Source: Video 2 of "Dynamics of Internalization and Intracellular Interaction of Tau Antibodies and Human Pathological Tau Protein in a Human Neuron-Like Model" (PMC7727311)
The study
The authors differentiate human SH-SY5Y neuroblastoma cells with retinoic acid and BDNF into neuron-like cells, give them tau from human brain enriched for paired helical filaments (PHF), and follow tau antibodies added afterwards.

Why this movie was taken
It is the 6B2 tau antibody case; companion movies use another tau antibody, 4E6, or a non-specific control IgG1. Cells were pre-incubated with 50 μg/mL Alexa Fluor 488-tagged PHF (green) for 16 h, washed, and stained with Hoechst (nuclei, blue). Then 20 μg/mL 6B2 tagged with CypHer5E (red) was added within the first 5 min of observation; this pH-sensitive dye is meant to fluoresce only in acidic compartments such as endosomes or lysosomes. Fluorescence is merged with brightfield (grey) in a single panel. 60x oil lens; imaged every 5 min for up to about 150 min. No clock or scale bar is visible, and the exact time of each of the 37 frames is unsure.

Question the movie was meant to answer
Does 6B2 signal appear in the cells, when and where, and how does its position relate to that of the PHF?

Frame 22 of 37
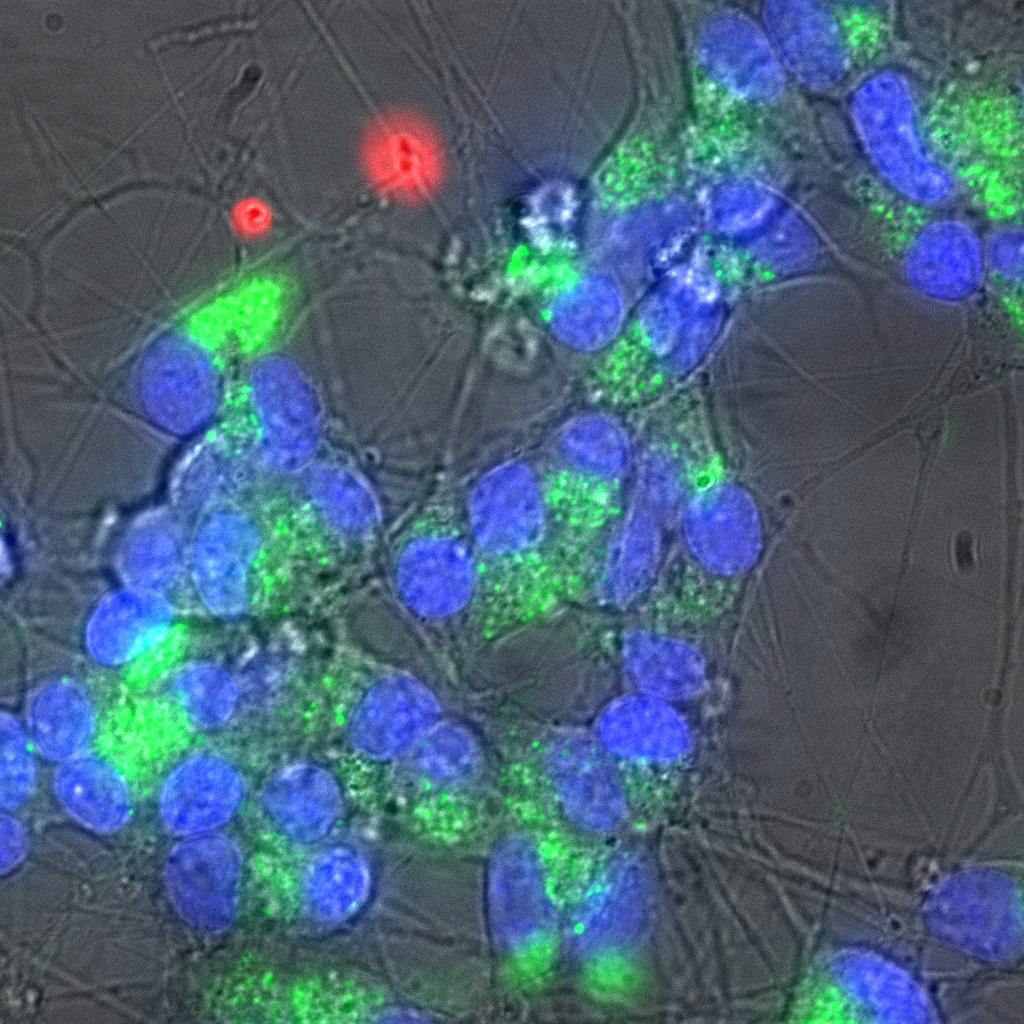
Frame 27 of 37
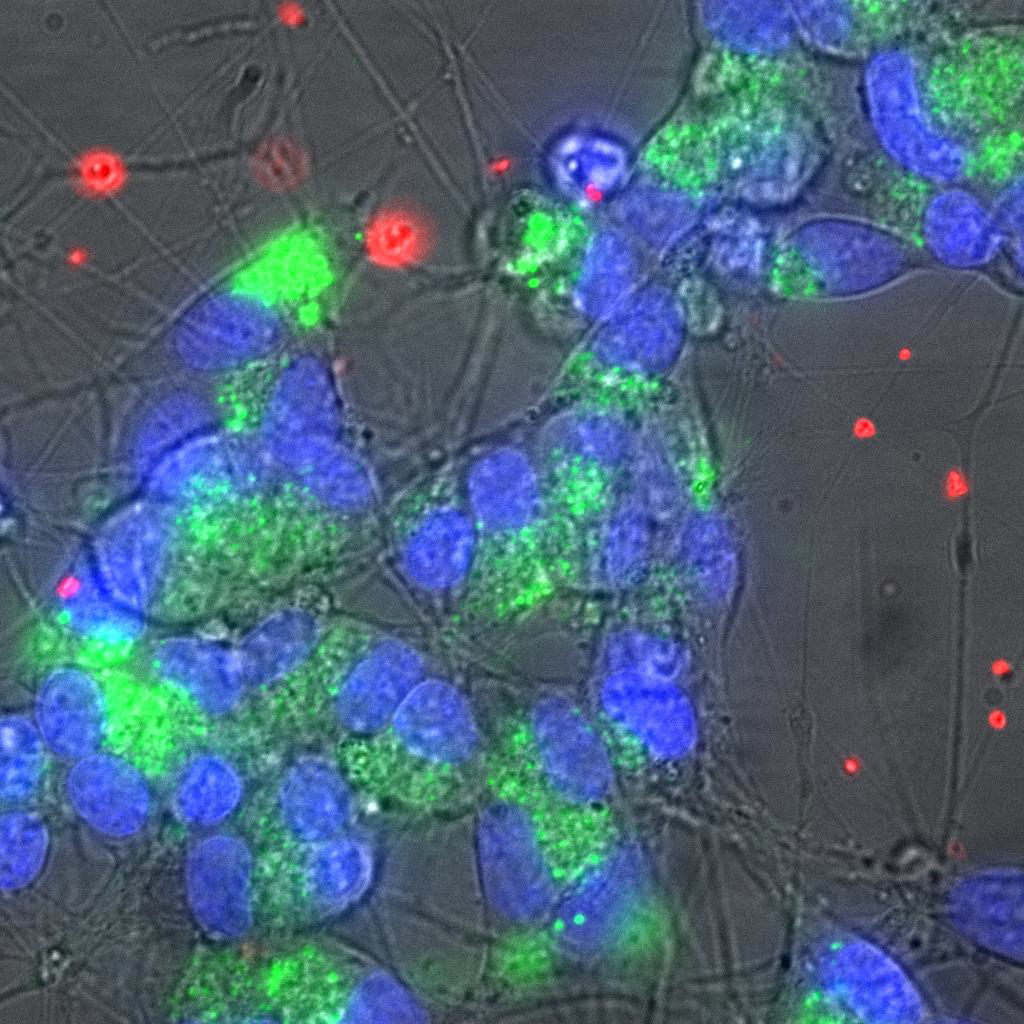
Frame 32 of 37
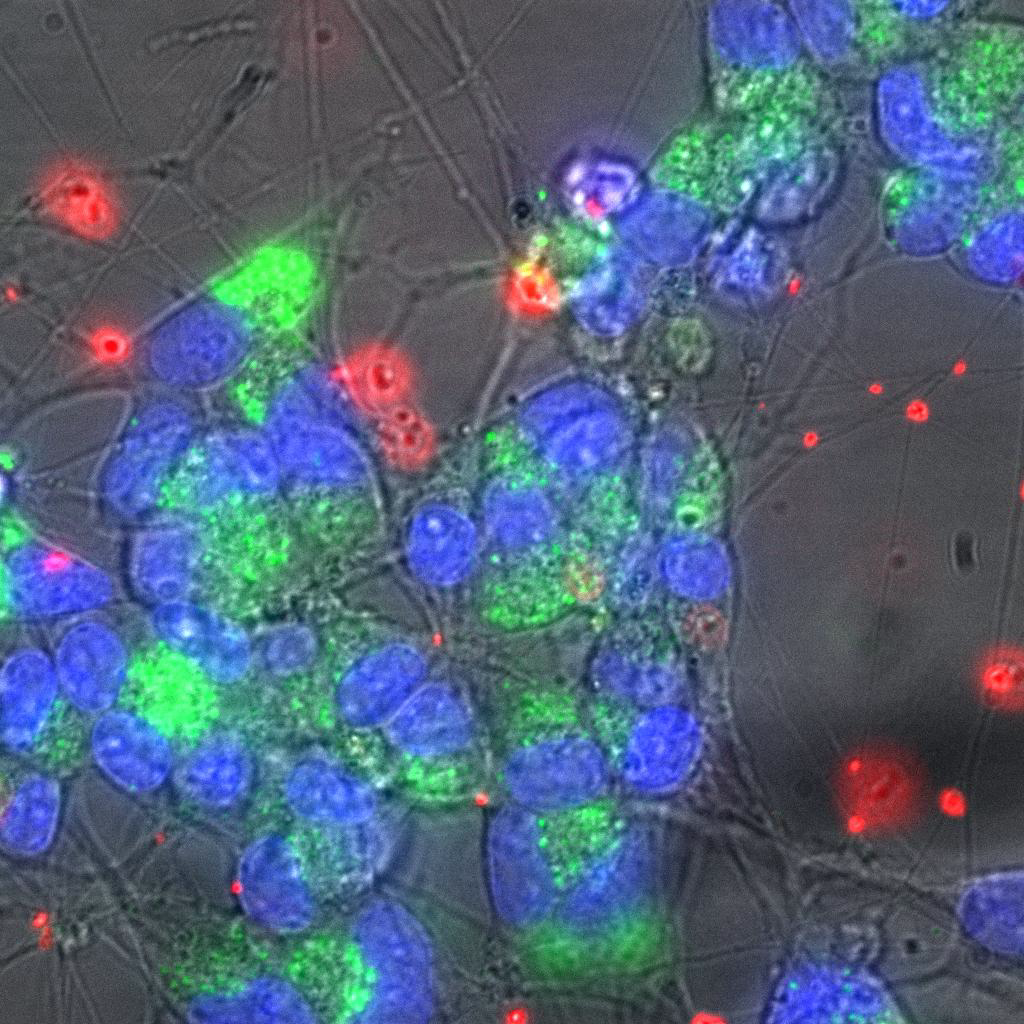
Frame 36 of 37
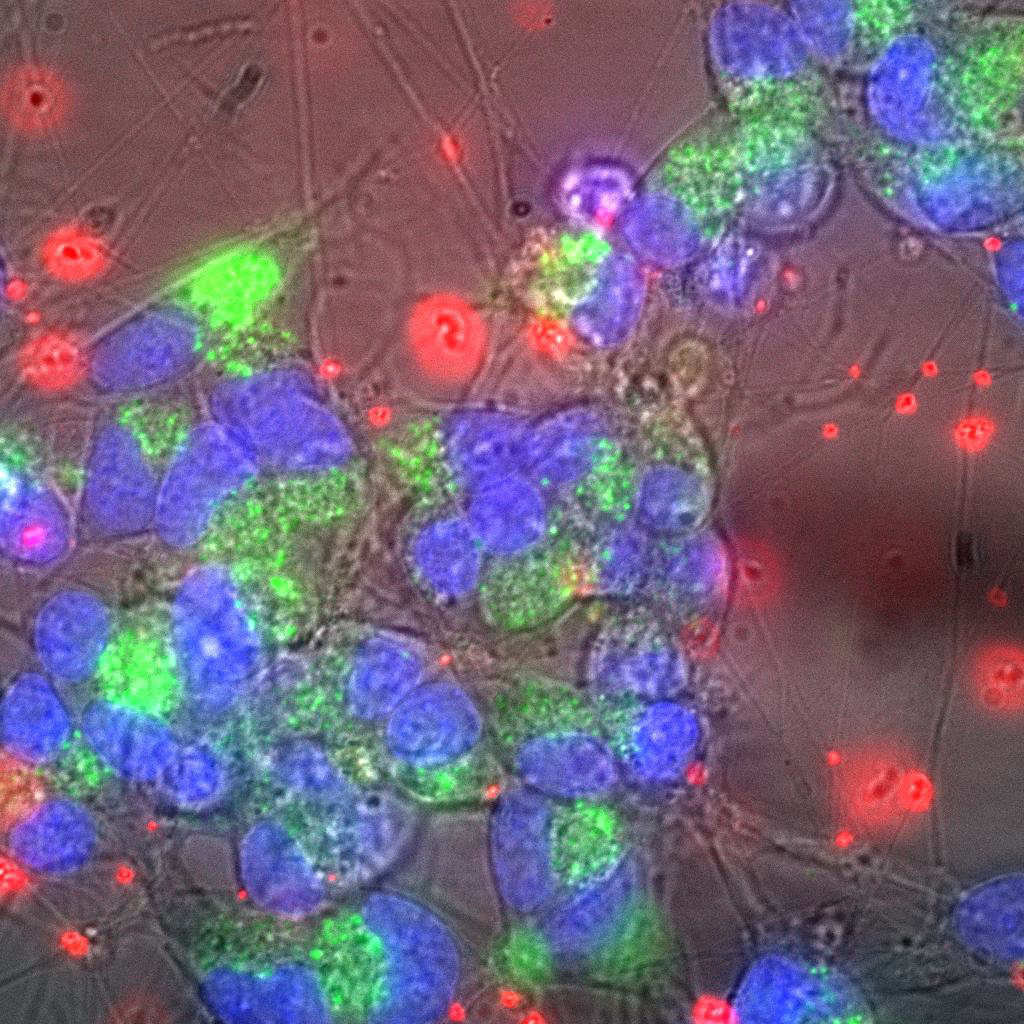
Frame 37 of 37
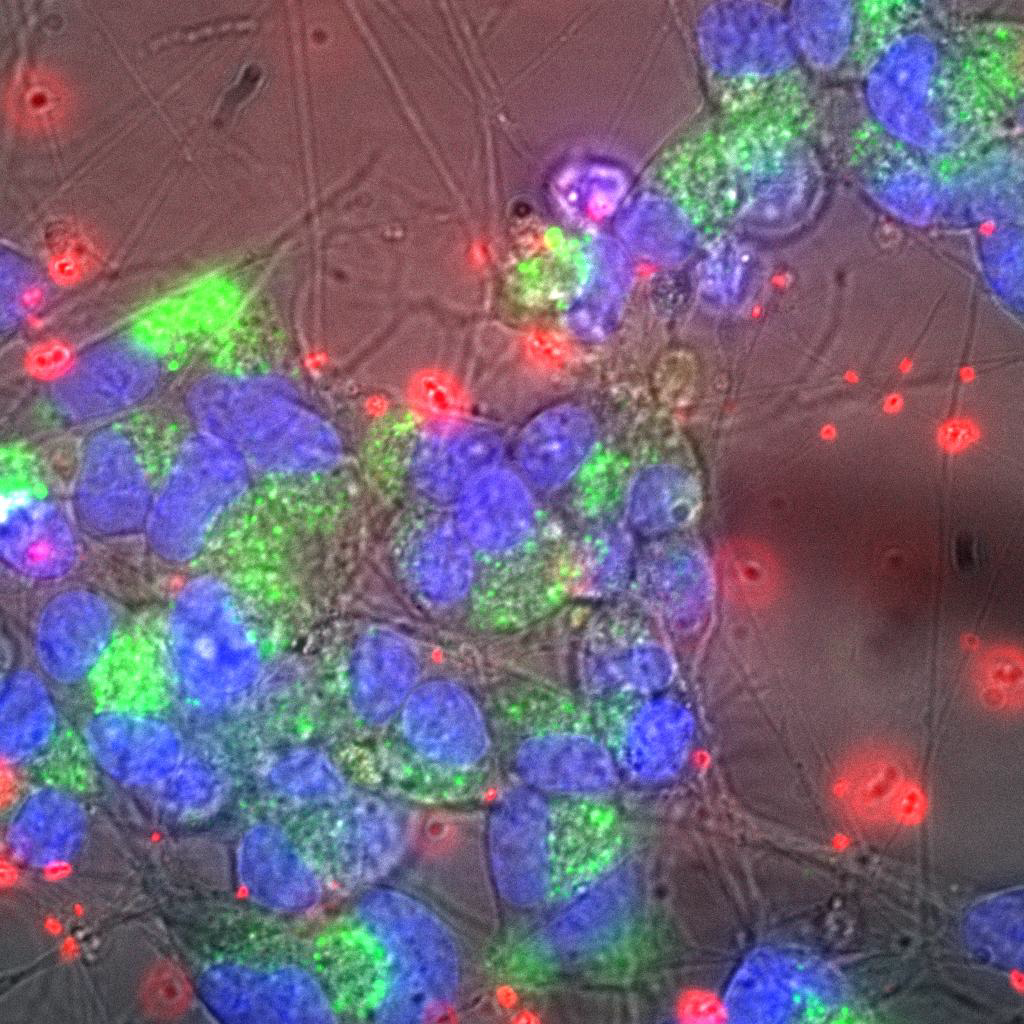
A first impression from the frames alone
6B2 signal beside PHF resolves from a faint ring into a compact group of small spots that stays with the cell. In the frames, weak CypHer5E appears over PHF-rich cytoplasm at about frame 29. It becomes a brighter, partly multi-spot patch by frames 33-36 and persists next to PHF while the cluster's nuclei rearrange. This is the most uptake-like signal in the movie: small, inside the cell outline and kept with the soma. Established: CypHer5E brightens in acidic endolysosomes. Inference: a little 6B2 reached compartments next to PHF compartments, and the side-by-side position with slight overlap suggests separate or only partly fused vesicles.

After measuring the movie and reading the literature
Apparent antibody uptake is probably a defocused particle
The red "group of spots" that seems to mark antibody entering a tau-filled cell is a round disc much like out-of-focus red particles lying away from cells, so this movie cannot show that the antibody entered small vesicles there.

The deciding tests, a z-stack, surface quench and bafilomycin, cannot be run on this single-plane merge. What follows concerns appearance in one patch in one movie; its cause is untested.

The signal is real. Near x 575, y 585, red excess is weak at frame 28, jumps at frame 29, fades to frame 31, peaks at frames 33-34 and declines by frame 37. None of 459 random PHF-rich positions passed a brightness-and-roundness test that the patch passed in 7 of 9 frames.

Its form differs from the description. After subtracting the other dyes and brightfield, a single round disc about 40 px wide remains, with ring and central brightness in several frames. The grain that reads as small spots is largely shared with the blue channel, hence with brightfield. Red objects of similar size off cells are equally round at 20 of 20 sites. A defocused antibody-bearing particle projected onto the cell is the simplest account, at about 65%.

Several results hold that figure down. Simulated dense clusters of spots also look round. The patch shows 8 local peaks at frame 29, though only 2-3 when brightest. Its profile at frames 33-34 is flat-topped, and it is smaller than the clearest off-cell rings. It stays within about 20 px for nine frames, although its steps do not track nearby texture. An engulfed globule (20%) or a tight vesicle cluster (11%) therefore remains possible.

The companion movies give context. In 4E6, where uptake is plain, red is mostly irregular granules: 36 of 45 blobs fail roundness and 71-83% of red pixels lie in PHF zones, against at most 7% for 6B2. In the IgG1 control, 258 of 315 similar-sized red blobs are round, and round red discs do overlie some PHF areas, but no true counterpart of this patch was found. Bright red over bare substrate and neurites also means that CypHer5E emission alone does not place antibody in an acidic compartment of the soma.

The paper shows the object without discussing it. The 150 min row of Figure 9A matches frame 31: the red panel has a faint smooth disc there, and the colocalization map is orange at that place, while the legend reports no change. One overlapping out-of-focus object could produce such a positive area. 

Somatic 6B2 with PHF was already seen at 24 h by confocal imaging in primary neurons (PMC5006503). Only an earlier time would be new, and one disc in one field does not establish it.

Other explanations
1) One large acidic compartment or engulfed antibody globule in the cell, perhaps defocused (about 20%). For: inside the outline, 9 frames at nearly one place, acid-sensitive dye. Against: no vacuole outline in green or blue; about 40 px is large for an endosome; red objects off cells show that dye signal here does not prove a compartment in the soma.
2) Cluster of small endolysosomes beside PHF vesicles, as proposed (about 11%). For: granular merge; 8 and 6 local peaks at f29 and f37; dense simulated clusters reach R2 0.8-0.9. Against: only 2-3 peaks at f32-36, when it is brightest; texture shared with blue; real granular uptake in 4E6 is usually irregular (36 of 45 blobs fail roundness).
3) Autofluorescence, bleed-through or dying-cell debris (about 4%). For: a small yellow body just below also turns redder. Against: PHF-bright areas elsewhere stay red-free.
4) Rising medium haze. Cell-free red minus green goes from -1 (f32) to 5, 13, 28, 37, 37 (f33-37); it affects late contrast but cannot alone make a local disc.

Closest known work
PMC7727311 (source, opened): same movie; Fig 9A shows the disc and its PDM signal without comment, and concludes separate compartments. PMC5006503 (opened by passages), nearest result: 6B2 added 24 h after PHF colocalizes with it inside primary neurons, by confocal imaging at 24 h. Same antibody and order of addition; differs in cells, optical sectioning and time. Only an earlier time (about 140-180 min) would be new, and that is not shown here. PMC11368818 (opened by passages): defocus and projection errors in widefield imaging, in bacteria; same class of problem. PMC7923005 (abstract only): fluorescent antibody aggregates as a flow-cytometry artefact.

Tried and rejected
Roundness as proof of a single particle: rejected after simulation, since dense clusters also score high. Motion with the cell: inconclusive, centring error is as large as the steps. Flux conservation to separate refocusing from brightening: inconclusive (clipping, haze). PHF-zone blob counts: thresholds shift with haze, rough contrast only. IgG1 PHF-soma patch: not counted as a match. A first null run and a first motion run failed on coding errors and were rerun. Searches found no report of this specific signal.

